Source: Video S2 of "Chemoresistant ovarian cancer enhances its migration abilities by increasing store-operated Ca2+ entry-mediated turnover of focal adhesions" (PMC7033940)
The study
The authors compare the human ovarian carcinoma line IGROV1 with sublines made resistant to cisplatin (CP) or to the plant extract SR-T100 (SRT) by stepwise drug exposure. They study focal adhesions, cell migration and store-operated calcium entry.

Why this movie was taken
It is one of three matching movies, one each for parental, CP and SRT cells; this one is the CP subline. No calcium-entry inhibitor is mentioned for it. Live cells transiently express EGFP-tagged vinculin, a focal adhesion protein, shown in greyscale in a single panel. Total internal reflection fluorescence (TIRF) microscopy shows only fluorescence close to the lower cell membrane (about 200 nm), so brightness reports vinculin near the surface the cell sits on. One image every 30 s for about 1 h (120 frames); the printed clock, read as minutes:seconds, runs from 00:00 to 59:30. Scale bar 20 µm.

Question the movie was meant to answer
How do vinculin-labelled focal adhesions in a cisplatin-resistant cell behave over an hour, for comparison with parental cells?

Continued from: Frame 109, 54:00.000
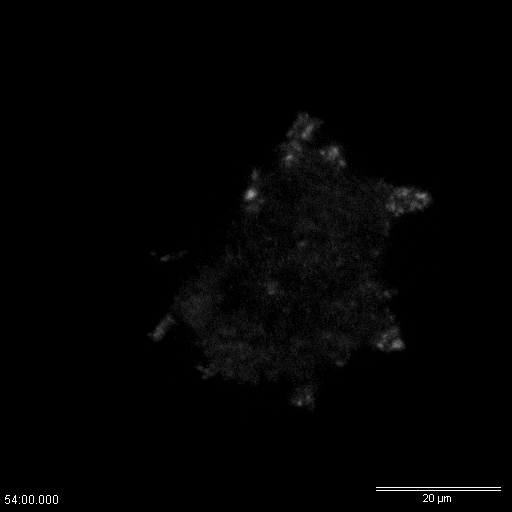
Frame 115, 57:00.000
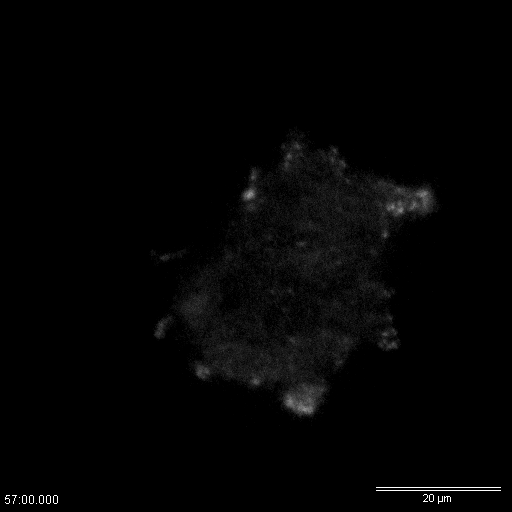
The cell is refilling its bottom lobe as the upper lobe gives up its recent advance. Vinculin in the bottom lobe is weak until 55:00 and rises fastest between 56:00 and 56:30, as the lobe widens from about 4 to 7 µm. By 57:00 the outer edge is brightest. Actin-driven spreading and membrane settling probably enlarged the lobe, with new contacts recruiting vinculin at its rim.

The upper lobe's outer zone holds until 55:30, then fades within a minute, leaving base puncta. The contacts beyond them were therefore too short-lived to anchor the 3 µm advance I described at 54:00.

The upper opposite corner gains vinculin at its tip by 55:30 and keeps its underside puncta, while the lower corner thins to a small cluster. The ventral spot flares at 55:00, leaves tiny puncta and fades by 56:00, as expected of an unloaded contact. New compact patches form along the lower margin toward the flank, whose streak shortens. The bright punctum beside the upper lobe persists, and the cell body stays in place.

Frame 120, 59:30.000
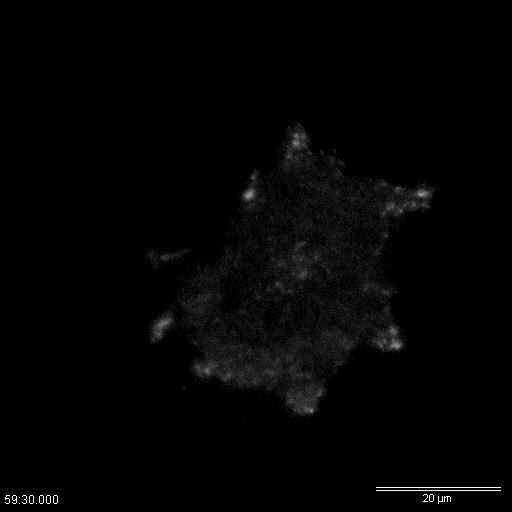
The cell ends the hour still recycling the same contact sites. Along the lower margin, the bottom lobe loses about a third of its vinculin, keeping diffuse signal and an outer-edge punctum, while a band flares toward the flank at 58:30. As that band thins to its far end, the flank streak, weakest at 58:00, brightens by 59:30. This repeats the order seen at 48:30–50:30, but the opposite order at 39:30–42:30 means that a travelling actin wave remains only one possibility, with overlapping independent cycles another.

The upper lobe regains tip vinculin from 58:00 and re-extends about 1 µm, so its collapse by 57:00 was another pause in reuse. The upper opposite corner loses diffuse signal but keeps tip and rim puncta, while the lower corner strengthens, probably recruiting vinculin under tension. A loose ventral group appears by 59:00–59:30, its fate unknown.

The punctum beside the upper lobe persists, bright without a break since 37:00, so contact lifetimes differ sharply. Over the hour the cell cycles contacts without net migration; whether this differs from parental cells needs the matching movie.

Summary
Integrins anchor the cell; talin links them to actin, and vinculin reinforces links under myosin tension. In this cisplatin-resistant cell, vinculin gathers in puncta and short patches at lobes facing several directions (00:00), and no lasting front emerges. Over the hour the lobes fill, empty and refill within minutes, often at the same sites. The upper opposite corner extends by 21:00, empties by 30:30, refills by 33:00 and narrows again by 47:00. The upper lobe advances about 3 µm by 54:00, loses this signal by 57:00, then partly re-extends by 59:30. Two lower lobes start to fail at 33:30–34:00; their tip puncta disappear by 36:30 and do not return, so that margin re-engages farther in. The lower corner keeps some vinculin throughout, and a punctum beside the upper lobe brightens from 37:00 and stays. Ventral puncta mostly last minutes, except one fixed spot present all hour that follows the haze and may not be a contact. Diffuse flares probably include membrane settling into TIRF range, and the dip at 33:30 was most likely illumination. The cell body stays in place.

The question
The movie answers partly. It clearly shows a stationary cell with dynamic, mostly small peripheral adhesions: many gain and lose vinculin within minutes, few elongate into plaques, and a minority of sites persist. Compare 21:00, 34:00 and 47:00 for the upper opposite corner, 34:00 with 47:00 for the lost lower tip puncta, and 00:00 with 59:30 for the unchanged body position. In the matching parental movie, adhesions are longer and many stay put: its vinculin pattern still correlates at 0.91 with itself after 5 minutes, against 0.64 here. A second resistant cell gives 0.78, and a resistant cell with store-operated calcium entry inhibited gives 0.90. This agrees with faster remodelling in the resistant line and a role for calcium entry, but each condition is one or two cells whose shape and haze differ, so it does not prove either. TIRF cannot always separate disassembly from membrane lifting.

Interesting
1. Lobes often refill at old sites, sometimes from a retained tip punctum (29:00–30:30, 41:30–43:00), though not always. Residual integrin contacts may mark sites for reuse. Reuse is well supported, the mechanism uncertain. Test: image integrin and vinculin together, with interference reflection to track membrane height.

2. Along the lower margin, activity passes toward the flank twice (48:30–50:30, 58:30–59:30) but away from it at 39:30–42:30, and over the hour no fixed order holds. Waves that can start at either end, or independent cycles that overlap, would both fit; confidence in a travelling wave is low. Test: kymographs around the margin with an actin marker, then Arp2/3 inhibition.

3. The site beside the upper lobe holds a changing pair of puncta at first, nearly fades around 18:00–19:30 and stays weak at 25:30–29:30. A punctum then forms 1–2 µm farther in, brightens from 37:00 and stays bright to 59:30 while nearby contacts come and go. It may be a tension-bearing anchor. I am fairly sure it lasts more than 20 minutes, but not that its load is high. Test: photobleaching recovery for vinculin exchange, a vinculin tension sensor, and low-dose myosin inhibition.

